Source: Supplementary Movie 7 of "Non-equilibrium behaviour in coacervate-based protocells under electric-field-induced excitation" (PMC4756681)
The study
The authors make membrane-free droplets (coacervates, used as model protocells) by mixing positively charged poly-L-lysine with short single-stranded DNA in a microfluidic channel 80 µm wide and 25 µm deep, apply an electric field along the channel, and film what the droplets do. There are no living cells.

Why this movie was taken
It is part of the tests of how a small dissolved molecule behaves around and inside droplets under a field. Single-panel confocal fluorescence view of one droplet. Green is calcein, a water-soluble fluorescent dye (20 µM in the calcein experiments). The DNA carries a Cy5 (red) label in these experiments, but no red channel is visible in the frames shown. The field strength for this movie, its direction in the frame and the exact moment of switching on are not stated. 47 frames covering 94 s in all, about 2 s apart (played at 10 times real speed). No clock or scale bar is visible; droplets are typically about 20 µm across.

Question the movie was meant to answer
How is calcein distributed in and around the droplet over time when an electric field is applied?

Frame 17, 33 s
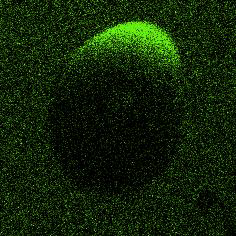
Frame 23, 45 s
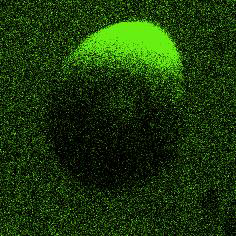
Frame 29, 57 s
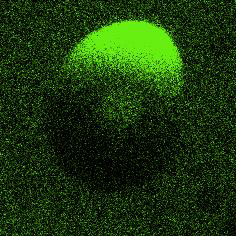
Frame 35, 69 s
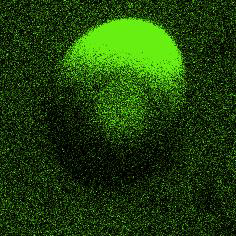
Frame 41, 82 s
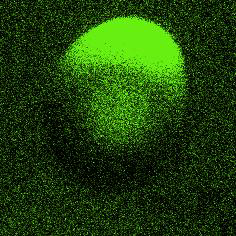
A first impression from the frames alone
The cap's front stalls for tens of seconds, then relaxes inward at the reversal: drift may be balancing diffusion. Seen: the cap is brightest at the sharp outer boundary. Its inner front advances until about 45 s, then hardly moves until 82 s, and spreads inward at 84-86 s just as loading ends. Established: dye driven in from the loaded face should keep advancing unless it is trapped, whereas solute pressed against a barrier settles into a stationary profile decaying away from it and spreads back when the drive stops. Inference: the notes' entry-side reading (cathode-facing end) is not the only one. Calcein could cross the dark interior at low concentration and pile up just inside the anode-facing exit boundary. A stationary polylysine-rich domain that binds dye is a third option. The choice changes the inferred field direction and the meaning of the cap.

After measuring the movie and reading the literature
Dye cap slows, nearly stops, then fades
In one filmed droplet, dye driven in by an electric field spreads inward quickly at first, then slows several-fold and nearly stops, and after the field condition changes it mostly fades rather than spreading further in.

This rests on one droplet in one movie, without recorded polarity and with a clipped cap core. No calcein control movie exists to repeat it.

A coacervate droplet that excludes calcein gains a bright cap at its upper end when a field is applied. The first reader saw the inner front stall from 45 s and relax inward at 84-86 s, and suggested dye pressed against the inside of the exit face.

The slowing is real. In 3 of 3 measurable strips the mid-level contour loses about half its speed between frames 12-20 and 23-34, from an initial 0.30 um/s in the best strip. A complete stop is weaker: it comes only at about 67-82 s, in 2 of 4 strips at one level and 3 of 4 at another, while the left strip still creeps.

The inward relaxation is weak. Two of 4 strips shift inward by 4-8 pixels just after the step, one of them beside the vacuole; none does at the brighter level, and none remains shifted inward by the last frames. Much of the signal is lost at the outer rim.

The exit-side reading is disfavoured. The cap's tail is about 2.2 um long and its later flattening implies diffusion of 0.05-0.7 um2/s, depending on how clipping is treated. Balance then allows drift up to 0.32 um/s, so dye needs at least 70 s to cross the droplet. The upper edge brightens within about 2 s. In the top of that range the numbers also match the early front speed, so the profile alone does not decide; the timing does. Fast transit followed by binding at the exit is not excluded.

Fig. 1a places the cathode at the top, and positive product also collects at the top. If the image follows the drawing, the cap is the entry end for anionic calcein, as the paper implies.

Why the front slows is untested. It overlaps vacuole growth. A polylysine-rich capture zone is disfavoured: in three other movies the top of droplets becomes slightly poorer in polylysine label relative to DNA label, the wrong sign.

The paper plots 22 s of front motion and calls velocity almost constant. Its later slowing is undescribed, and its panel times look like frame numbers by eye. The result limits how far the published mobility can be extended; it is not a new mechanism.

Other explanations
1. Drift-diffusion pile-up inside an anode-facing exit (first reader): about 6%. For: constant tail length; near stop; brief inward shift in 2 of 4 strips. Also for it numerically: if the clipped core is extrapolated, D can be as high as 0.7 um2/s, and D divided by 2.2 um is then 0.32 um/s, equal to the early front speed. Against: D from post-step fits is 0.05-0.3 um2/s unextrapolated, up to 0.7 extrapolated (these fits assume no field after frame 42, untested). That gives drift of 0.02-0.32 um/s, so crossing about 23 um takes at least 70 s; the cap appears in about 2 s. Filling it through an interior at or below about 12 AU needs at least 4.4 um/s, hence D near 10 um2/s, which fits badly (5-13 um2/s). Survives only if dye is fast inside and binds at the exit. A travelling front also has a constant tail.
2. Polylysine-rich pole: about 8%. Against a fixed domain: Cy5 uniform before the field in Fig. 4b, and the front moves over 6 um. Against a field-induced one: in S2-S4 the green (PLL) to red (oligo) ratio is LOWER at the top during the field, the capped end here, if orientations match.
3. Display saturation making a false stop: under 5%; levels 120-200 slow alike in strips C, R and R2, apart from C at 120 late, where the vacuole intrudes.
4. Circulation, focus change or vacuole-driven displacement: about 10%; one channel cannot exclude them. Droplets are hemispheres on the wall (Fig. 1b), so thickness may vary under the cap.

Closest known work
PMC4756681 (opened; source, nearest): same cap and early front; Supp. Fig. 4 and Fig. 5g show a cationic product polarised by the field, evening out about 20 s after switch-off. New here: only the slowing and near stop after the plotted period, in one droplet.
PMC9372540 (opened, passages): polarizable coacervates and internal convection in fields; no dye-entry front in passages read. It cites Yin 2018, Soft Matter 14:6514, not found in the search and unread.
PMC13616953 (opened, passages): coacervate electrophoresis and dye partition; expects field-driven changes without measuring them in passages read. It cites Liu 2022 (Langmuir), unread.
PMC11053090 (search abstract only): droplet electrophoresis.

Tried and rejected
Frame repeats: none. Square-root diffusion: worse than a saturating advance (AICc 76 against 38 at level 150), though at level 80 a straight line fits as well, because the vacuole intrudes. Tail fits in the centre strip: vacuole lies in it. Wake brightness above the cap (56.5 against 46.4 AU beside it, frames 30-41): could be glare. Gradient inside the vacuole: flat, no polarity. Switch-off versus reversal at frame 42: the lower bath stays brighter to the end, neither explains it cleanly; left open. My first draft used PLL enrichment as support for cathode-end capture; Fig. 1a and the ratio's sign go against it, so withdrawn.

